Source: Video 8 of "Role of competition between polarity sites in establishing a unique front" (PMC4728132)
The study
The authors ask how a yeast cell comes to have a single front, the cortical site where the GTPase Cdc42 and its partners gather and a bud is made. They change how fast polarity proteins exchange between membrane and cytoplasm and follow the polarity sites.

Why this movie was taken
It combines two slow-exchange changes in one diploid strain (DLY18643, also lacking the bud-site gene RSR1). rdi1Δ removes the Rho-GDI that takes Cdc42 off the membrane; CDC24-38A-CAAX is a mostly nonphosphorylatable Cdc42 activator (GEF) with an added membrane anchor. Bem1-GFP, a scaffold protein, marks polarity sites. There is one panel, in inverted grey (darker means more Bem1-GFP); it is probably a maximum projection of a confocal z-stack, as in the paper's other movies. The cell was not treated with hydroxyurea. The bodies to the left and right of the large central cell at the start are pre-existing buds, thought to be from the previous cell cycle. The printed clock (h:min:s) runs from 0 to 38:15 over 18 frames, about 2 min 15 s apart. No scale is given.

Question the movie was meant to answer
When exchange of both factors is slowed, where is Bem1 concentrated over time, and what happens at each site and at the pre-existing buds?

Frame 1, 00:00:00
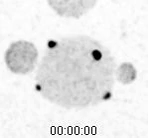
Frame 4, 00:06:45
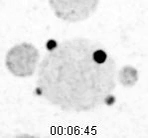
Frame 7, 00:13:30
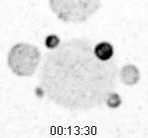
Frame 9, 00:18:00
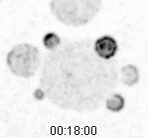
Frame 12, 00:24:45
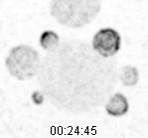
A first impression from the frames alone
The poorer sites gain Bem1 while a richer one declines: possible slow equalization. Seen: the two weaker sites end up richer. The lower-right bud gains several-fold and passes the upper-left bud, and the smallest nearly doubles. The upper-left bud declines after about 13:30, while the largest levels off and falls only at the end. Known: ordinary positive feedback with fast exchange favours the richer cluster. Inference: the sites may be converging, not merely competing too slowly to resolve, for example because growing membrane, saturation or local inhibition limits the rich sites. Early saturation hides signal in the strongest foci, so the true convergence could be larger than it looks.

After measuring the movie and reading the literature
One weak yeast bud overtakes a stronger neighbour
In one yeast cell making four buds at once, one bud that began with less of the polarity protein Bem1 outgrew a richer neighbour and ended with more, but the four sites as a group did not become equal, and late on each bud's Bem1 simply matched its size.

What could not be tested comes first. There is one cell of this genotype, no unsaturated summed stack and no block of growth, so any cause is inference.

Four new buds grow together on one slow-exchange mother. The first reader proposed that Bem1 is being slowly shared out: poorer sites gain while a richer one declines.

Part of this is real. The lower-right bud rises 4.3-fold and passes the upper-left bud at about 22:30; their ratio falls from 1.5-1.9 to 0.61 and the crossing survives other backgrounds and apertures. Early clipping lowers mainly the two upper sites, so the reversal in this pair is larger than it looks.

It is 1 of 6 pairs. From start to end 2 pairs narrow, 3 widen and 1 reverses. The smallest site nearly doubles but its share does not rise. Inequality goes 0.325, 0.379, 0.342. The upper-left bud's 17% fall is no more than the fading of a neighbour and an old bud, though its share falls, and its uncorrected signal above cytoplasm does too. The largest site's clipped total could not be recovered, so hidden group convergence is not excluded.

What converges is Bem1 per projected area: 53-58 in all four buds at the end, with areas 5-fold apart. Final content shares match area shares, and spots have become rims and speckled shells. Lower-right enlarges about twice as fast as upper-left after 13:30, and by a brightness-independent outline its area is already larger then, about 9 min before the content crossing. I therefore favour Bem1 spreading over buds and coming to match their size. Against it, a frame-to-frame lag test shows no lead of growth over content, content scales with area in frame 1 too, and shared cytoplasm and projection may contribute.

Other movies do not repeat it: in Video 7 the richer site's share rises in 2 of 2 cells, and in Videos 6 and 1 losing sites disappear. By eye, Fig 8C has one late weak site that becomes a large bud.

Fig 8E shows this cell and its final size order; I found no comment on it. The paper says larger clusters give a growth advantage, to which this pair is an exception. Equalization was named and tested in 2021: 3 of 32 possible cases. Equal peaks with unequal totals are in theory already. What remains new is one post-budding rank exchange.

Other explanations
1. True equalization (poorer sites recruit better): about 12%. For: LR's share rises from 0.15 to 0.29 as UL's falls; 3 of 6 pairs narrow after mid-movie; density converges; clipping hides early inequality in the richest sites. Against: only 2 of 6 pairs narrow from start to end and 3 widen; UR/UL doubles; LL's share does not rise; UL/LR overshoots equality and keeps going to 0.61. Same-phospho-mutant cells mostly compete or coexist before budding. Untested: photobleaching transfer between buds.

2. Saturated coexistence or very slow competition as the main account: about 15%. For: all four sites survive; theory allows equal peak concentration with unequal totals. Against: does not by itself explain the UL/LR exchange.

3. Post-budding competition with UL losing: about 8%. For: the paper reports smaller buds abandoned after emergence; UL's share and raw excess fall. Against: UL was the richer of the pair, keeps enlarging at 8.5 px/min, and its bleach-corrected total does not fall.

4. Artefact making the whole crossing: about 5%. For: heavy early clipping, one display movie, projection. Against: clipping lowers UL's early value, so the true UL-to-LR reversal is larger; uniform bleaching cancels in ratios; a brightness-independent outline crosses too.

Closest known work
NEAREST: PMC8116050 (opened at passages), eLife 2021. It tracks summed Bem1 in two-site cdc12-6 rsr1Δ CDC24-38A cells: 15 of 32 competition, 14 coexistence, 3 possible equalization (Fig 6D). Same: Bem1 share per site, GEF phospho-mutant, and the equalization idea itself, named and tested. Differs: stops at bud emergence, two sites, no CAAX anchor or rdi1Δ. Left as new: one rank exchange between growing buds after emergence.

PMC5916526 (opened at passages): theory; saturated peaks share nearly the same maximum concentration but keep unequal total content. Differs: no bud growth.

PMC4728132 (source, opened): competition continues after budding and the larger cluster's bud is favoured.

PMC7409549 (opened at passages): Bem1 held at bud tip and cortex; growth becomes isotropic in large buds and the Bem1 complex disassembles there. Differs: single-budded cells.

PMC3730058 (not opened; abstract opening only): septins inhibit Cdc42 at bud emergence.

PMC7563139 (opened, no match for equalization words).

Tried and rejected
- Mother as bleaching reference: rejected, its 67% fall (37.2 to 12.3) includes loss to buds. Neighbour and old bud disagree (24% versus 42%), so absolute trends are uncertain.
- Recovering UR's clipped total: fit hit its bound.
- Old-bud cytoplasm subtraction and four paddings with local background: crossing persists.
- My first area measure used a fixed intensity threshold, which brighter sites inflate; repeated with half-maximum outlines: crossing persists and is earlier.
- Lag test for growth leading content: negative or indecisive.
- Exponent as a late-only signature: not specific, 1.09 in frame 1.
- Video 7 as positive control: the tracking does detect divergence.

